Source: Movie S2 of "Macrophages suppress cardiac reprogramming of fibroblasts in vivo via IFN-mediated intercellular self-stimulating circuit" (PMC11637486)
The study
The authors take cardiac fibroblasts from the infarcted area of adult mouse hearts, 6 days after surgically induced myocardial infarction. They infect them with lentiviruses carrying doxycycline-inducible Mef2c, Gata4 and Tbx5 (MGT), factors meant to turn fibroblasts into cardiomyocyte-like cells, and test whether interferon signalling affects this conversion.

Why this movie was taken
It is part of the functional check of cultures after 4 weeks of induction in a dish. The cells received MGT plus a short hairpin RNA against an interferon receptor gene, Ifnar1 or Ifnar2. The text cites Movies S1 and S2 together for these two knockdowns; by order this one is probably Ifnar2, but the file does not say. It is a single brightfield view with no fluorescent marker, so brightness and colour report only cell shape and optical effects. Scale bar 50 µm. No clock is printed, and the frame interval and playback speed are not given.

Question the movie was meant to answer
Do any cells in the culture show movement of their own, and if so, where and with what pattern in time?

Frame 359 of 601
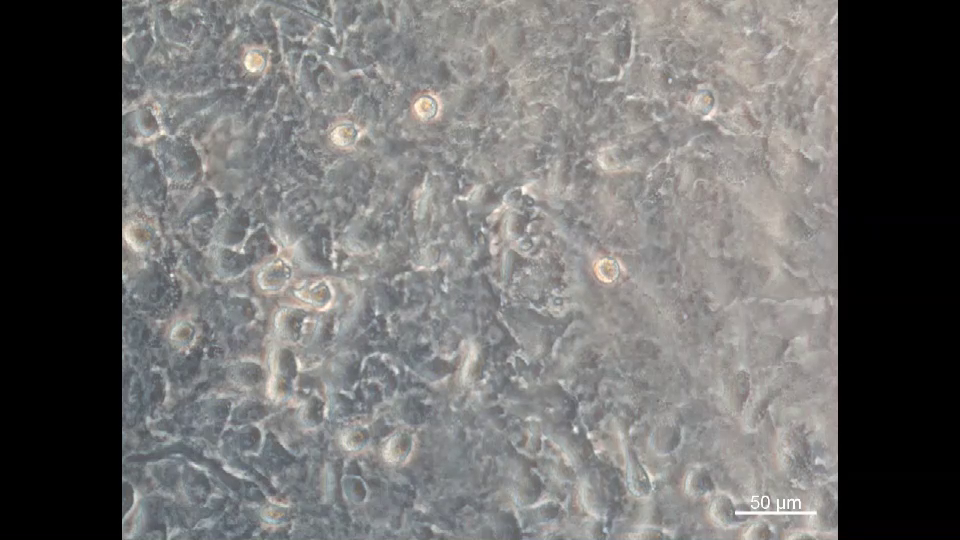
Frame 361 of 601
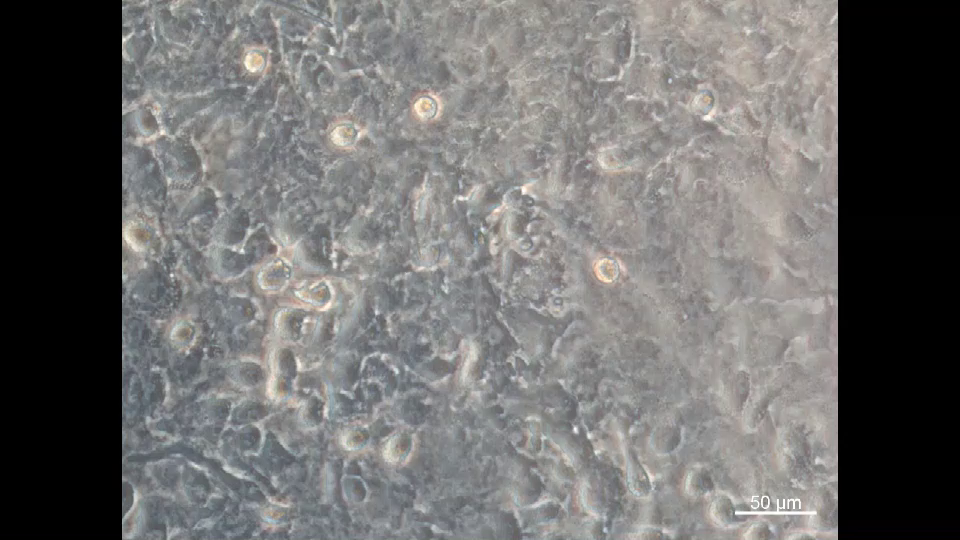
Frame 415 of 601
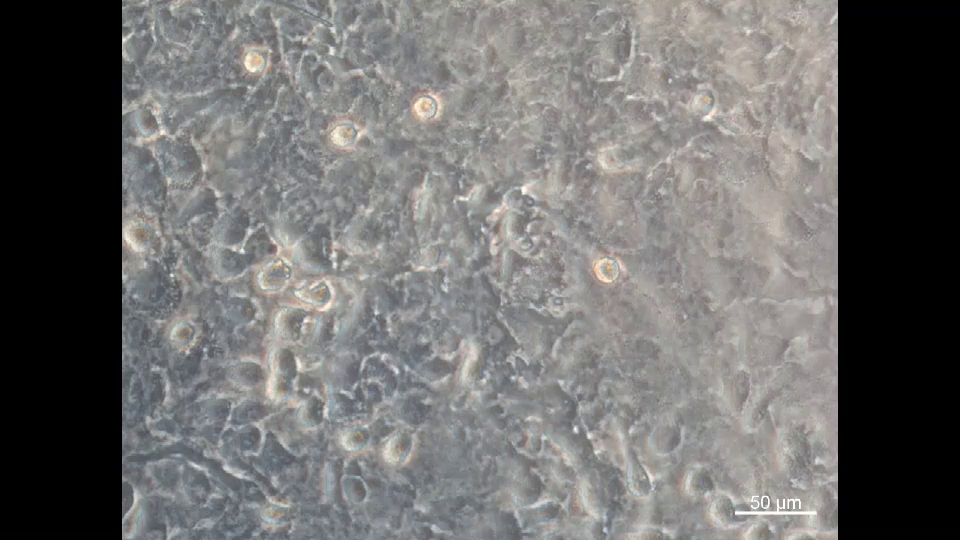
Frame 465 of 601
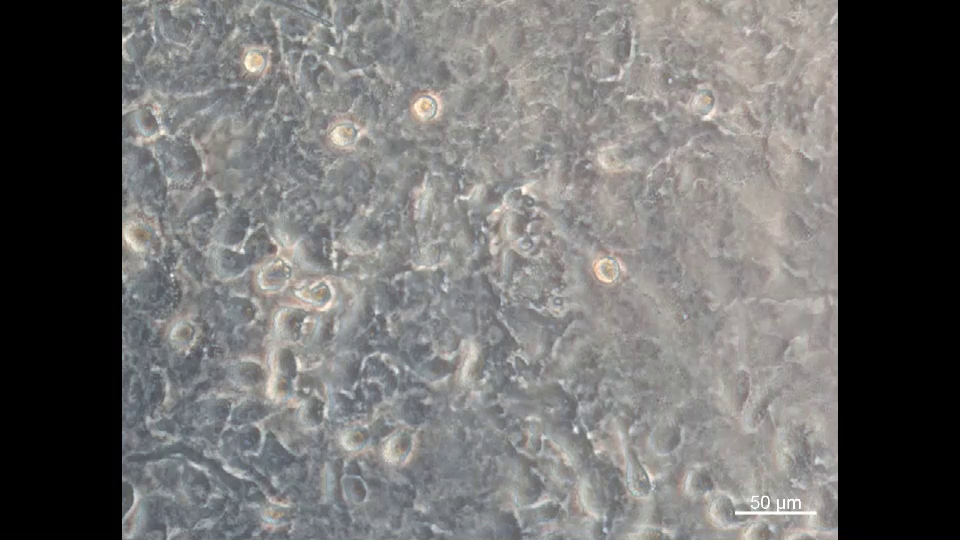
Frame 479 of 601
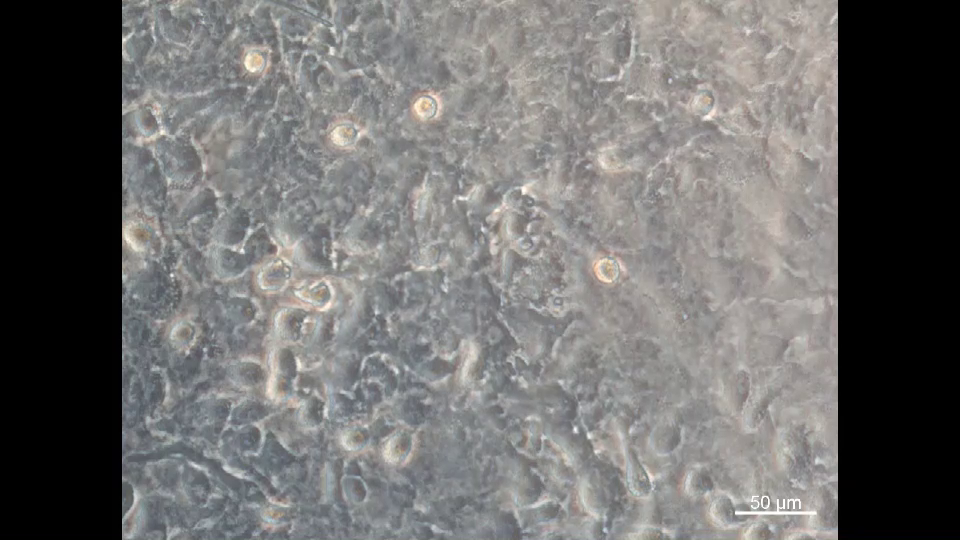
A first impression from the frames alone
An apparently skipped beat, then an early beat that seems to reset the sheet's rhythm. The notes place sheet beats at 365, 381, 397, then 429, 435, 451 and 467. The 397 to 429 gap is 32 frames, twice the preceding 16-frame step, as if one beat was dropped while an underlying clock kept time. The bridge moves at 411 and the strip and granular-to-club area at 415, close to when the sheet's missing beat was due. After the early beat at 435, the next beats fall 16 and 32 frames later, counted from the early beat and not from the old series. In heart tissue, a dropped beat with preserved phase suggests failed exit or failed contraction, while restarting from an early beat suggests pacemaker reset. The notes call the timing uneven without considering these structured causes. The sequence is short, every second frame was measured, and 451 falls on a video redraw, so this is suggestive only.

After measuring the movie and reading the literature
Skipped beat is two patches' beats mixed
The apparent skipped beat and rhythm reset most likely come from counting together the beats of at least two overlapping patches of tissue that each contract irregularly along their own axis.

First the limits. A true reset needs timed pacing, and a silent beat needs calcium or voltage from the same cells; neither can be done here. Timing is good to 2-4 frames, and coupling between units could not be settled.

The culture beats, in several patches. The first reader listed one train on the central flank with a beat dropped after 397 and a reset at 435. The movements exist, but they come from at least two contraction patterns. Unit A shortens along (450,165)-(425,230); unit B along (535,155)-(465,225), its lower end reaching into the same flank. Using templates made outside the window, 6 of the 7 listed beats are assigned: A alone at 365, 397 and 429; B alone at 435 and 451; both at 467. The seventh, 381, fits neither. A box over the overlap returned 6 of the reader's 7 frames, missing 429 and adding 415.

Seen separately, A shows no gap or reset here. Its onsets are 361, 393, 427 and 463. At 413 it moves 0.02 px, against 1.3-2.4 px in its beats; the motion at 411-413 is B's (0.99 px). The 'early' beat at 435 is B's, and B had already beaten at 399 and 413.

Some results count against a clean picture. At 381, A's axis moves 0.27 px, just over noise (0.25), so a weak A beat is not excluded. Away from the template frames, only 10 of 13 A beats and 10 of 16 B beats are free of the other pattern. B's train differs between methods (22 of 26 beats matched), whereas A's does not (20 of 20). No 16-frame preference was found (A p=0.68, B p=0.17), but this test loses power at 3-frame error (0.26). B may lead A by 12 frames in one method (p=0.045) but not the other (p=0.53). I therefore claim mixing of units, not uncoupling.

In S1, patches in different clusters are uncorrelated (0 of 16 pairs), but 7 of 12 pairs within a cluster are correlated. The calcium movies could not be scored.

The paper reports beating and counts clusters (Fig. 1I) without rhythm data; Fig. S2 adds none. Independent beating, and unstable synchrony through fibroblasts, are known in primary cardiomyocytes (PMC3123623). The skip and reset are best read as an artefact of pooling; what is left, irregular beating of two unmarked patches in one movie, is ordinary.

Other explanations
1. Dropped beat with preserved clock (about 5%): for, 381 carries a trace of A motion (0.27 px, coefficient 0.23), which could be a weak mid-interval beat, and A's steps of 32-36 could be doubles of 16. Against, 381's pattern correlates with A at only 0.24, A is at 0.02 px at 413, and no 16-frame preference was found. That last test is weak at 3-frame timing error. Needed tests, not possible here: calcium or voltage of the same cells, every original frame.
2. Reset by an early beat at 435 (about 3%): for, beats at 451 and 467 and an equivocal B-leads-A lag (p=0.045 in one of two methods). Against, 435 is B's; A carries on (427 to 463 = 36 frames); A intervals containing a B beat average 30.4 frames (n=16) against 24.7 without (n=3), too few to judge. A reset test needs timed pacing, which cannot be done.
3. Codec artefact: under 2% for the motion itself, since displacement exceeds quiet areas and 365, 397, 429, 435 and 467 are off the 30-frame redraw; 451 is on it. It does blur timing.
4. One unit changing its contraction axis (about 3%): for, several beats are mixed; against, both templates recur through the movie and add at 467.

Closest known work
PMC3123623 (opened, passages), the nearest: two cardiomyocytes not in contact beat independently, and fibroblast-bridged pairs gain and lose synchrony. Same: irregular beating units in a muscle/fibroblast mixture. Differs: primary cardiomyocytes on a chip, with known cell identity and electrical recording.
PMC8178324 (opened, passages): interval mean and CV from video for isolated cells and clusters; differs in cell type.
PMC12900431 (opened, passages): phase resetting of hiPSC-cardiomyocyte spheroids with timed light pulses, the test this reset claim would need.
PMC7953844 (opened, passages): beating iCMs from the same fibroblast source; no synchrony passage found.
PMC6482135 (opened, passages): counts of beating loci and oscillating cells.
Left as new: only a description of two unmarked patches in one movie; no new principle.

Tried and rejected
Raw-intensity SVD carried codec steps; intensity ICA was dominated by re-encode jumps; flow ICA gave A-like and B-like components (5, 4) and otherwise mixtures. 16-frame periodicity: negative, weak at 3-frame error. Same-time coincidence: at chance. Lagged coupling: equivocal, power 0.54. Calcium NMF: decay steps only, no positive case, so no conclusion. My first draft said neighbouring sites in S1 keep separate rhythms and that A and B are uncoupled; a check does not support either, and both are withdrawn.

